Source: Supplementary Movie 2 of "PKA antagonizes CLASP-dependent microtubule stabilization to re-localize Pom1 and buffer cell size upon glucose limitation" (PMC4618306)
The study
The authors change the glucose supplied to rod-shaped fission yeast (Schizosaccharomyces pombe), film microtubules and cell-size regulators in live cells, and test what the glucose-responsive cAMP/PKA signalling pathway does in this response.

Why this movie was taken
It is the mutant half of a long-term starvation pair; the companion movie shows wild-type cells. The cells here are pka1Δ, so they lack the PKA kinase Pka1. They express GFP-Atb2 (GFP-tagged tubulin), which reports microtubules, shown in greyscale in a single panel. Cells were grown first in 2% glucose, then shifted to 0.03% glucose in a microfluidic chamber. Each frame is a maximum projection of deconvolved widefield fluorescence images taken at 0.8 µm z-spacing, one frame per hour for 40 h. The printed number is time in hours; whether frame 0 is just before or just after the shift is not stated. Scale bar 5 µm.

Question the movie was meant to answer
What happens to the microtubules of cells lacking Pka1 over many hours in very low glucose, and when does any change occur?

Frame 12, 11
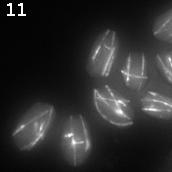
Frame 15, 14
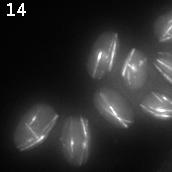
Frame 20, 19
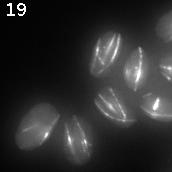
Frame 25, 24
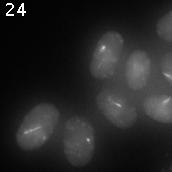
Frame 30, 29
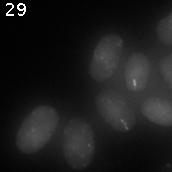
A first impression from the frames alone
Bundle number falls before bundle length, leaving a transient stage of one long bundle per cell. Seen: by clock 20-22 several cells carry fewer bundles, but those that remain are still long, often with a bright middle. At clock 22 the uppermost cell, lower neighbour and lower-right cell each have essentially one dominant long bundle, and only afterwards do short pieces and spots prevail. Inference: nucleation or bundle founding probably fails, or bundles coalesce, before elongation and rescue fail. This differs from the wild-type companion, where shortening comes first. Established: quiescent fission yeast can form a stable single antiparallel bundle linked to the spindle pole body (the Q-MT bundle). The stage at clock 22 resembles a brief, failed attempt at that state, which the notes do not consider. Caveats: hourly sampling and projection that can merge bundles.

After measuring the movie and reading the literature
Starved mutant cells may lose bundles before shortening
In one hourly frame, 22 hours into starvation, five of six fission yeast cells lacking the kinase Pka1 had lost a larger share of their microtubule bundles than of their longest bundle's length, but the order is weak, one cell went the other way, and nothing shows that the last bundle is the stable bundle of resting cells.

The key tests for this claim (3D counts, a spindle-pole marker, minute-scale imaging, drug resistance of the last bundle) cannot be run on an hourly projected movie. What can be tested is the order in six cells of one field, and it is weak.

Fission yeast without Pka1 keep about three long bundles per cell through 19 h in 0.03% glucose. At 22 h the mean count is 46% of baseline while the longest bundle is at 78%; by 24 h both are near 35%. Peaks counted across the cell show the same drop at 22 h. At that frame 5 of 6 cells have lost relatively more bundles than length, and the bottom-middle cell does the opposite. The direction holds in only 3 of 6 cells at 21 h, 4 of 6 at 23 h and 3 of 6 at 24 h. The mean gap at 22 h is 33 points, with a bootstrap range of 2 to 56; at 23 h the range includes zero. A stage with one long bundle is seen in 3 or 4 of 6 cells at 22 h, against 8-10% of earlier cell-frames. So the picture the first reader saw is there, but as one frame rather than an established stage.

Artificial dimming of earlier frames mostly lowers number and length together. None of 24 dimmed cases reproduces 46% with 78%, but the gap reaches 25 points, so fading below detection remains a serious rival. Lengths at 22 h match random removal of whole bundles, within a wide range. Merging is unlikely as the main route, since filament signal falls with number and survivors are not brighter.

Cause is untested. A strict failure to found new bundles is disfavoured by one cell that has two bundles again at 23 h. The likeness to the quiescence bundle is unsupported: the traced bundles of three cells reorient or are replaced within an hour, one barely turns, and all are short or absent by 24-25 h. The bright middle is present from clock 0, as expected of ordinary overlaps. Without a pole marker a failed attempt cannot be excluded.

In four wild-type cells number and length fall together over the first 8 h, and two settle on one short rod. The paper reports fast shortening within minutes, which hourly frames cannot order.

The paper states that mutant microtubules remain long to 30 h and then vanish; it does not count bundles late. Nearest opened paper is the source itself; the fission yeast quiescence paper could not be read. What is left as new is a tentative order of loss.

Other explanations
1. Dimming/detection plus ordinary shortening, number and length falling together (about 30%). Dimming filaments in 8 baseline frames at three strengths (24 cases) lowers both; none gives 46% with 78%, but the gap reaches 25 points in one frame (at 0.3x) against 32-33 observed, so this control weakens the rival without excluding it. This corrects my earlier stronger reading of it. Background changes little before 22 h.
2. Chance sampling of dynamic arrays in six cells (about 15% for the apparent order): P=0.03/0.015 for a frame chosen by eye; 23 h interval includes zero.
3. Coalescence as main route (about 10%): predicts conserved filament signal and brighter survivors; signal falls roughly with number and peak contrast at 22 h (0.22-1.06) is in or below the 16-20 h range (0.39-1.61). Partial merging and projection overlap are not excluded.
4. Q-MT-like bundle (about 5% overall): predicts one persistent anchored bundle. Traced longest bundle reorients or is replaced hour to hour (N 29 to 49 degrees, with two bundles at 23 h; L 111, 97, 151; M 92 to 55) but U barely turns (88 to 83 degrees at 22-23 h), which does not speak against it; all are short or absent by 24-25 h. The bright middle is present from clock 0. No pole-body marker or MBC test.

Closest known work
Nearest opened: PMC4618306 (source, opened by passages and figures): same movie, final loss, and the idea that low CLASP activity loses whole bundles. Left as new: only the tentative number-before-length order in late-starved pka1-deletion cells. PMC10963028 (opened by passages): budding yeast quiescent nuclear bundle is built and stabilised over about two days and its introduction says quiescent S. pombe form very stable microtubule structures; here bundles vanish instead. Laporte et al. 2015, the S. pombe quiescence bundle paper: not readable (guessed id PMC4494004 not in the open collection); known only from memory and from its citation, so overlap with it is unchecked. PMC6459531 and PMC8015250 opened by keyword only: nothing relevant found. PMC6468777, PMC2996303, PMC6826280, PMC10914512: abstracts only, not opened.

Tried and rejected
First cell masks clipped cells, replaced by hand-set ellipses. Threshold 0.05 rejected: about 3 false bundles per cell at 30 h. Per-cell half-times too noisy: number half-times scatter 16-27 h, and do not consistently precede length half-times (22-24 h) - e.g. L and M have number later at threshold 0.08. First filament measure had too high a floor. A first run of the added tests returned nothing and was rerun faster. Tracing errors remain (M at 14 h under-counted; short cross-lines; wild-type 0 h includes the scale bar). No repeated or spliced frames. My first draft said wild type shortens first on an hourly scale; the tracer does not show that and it is withdrawn.

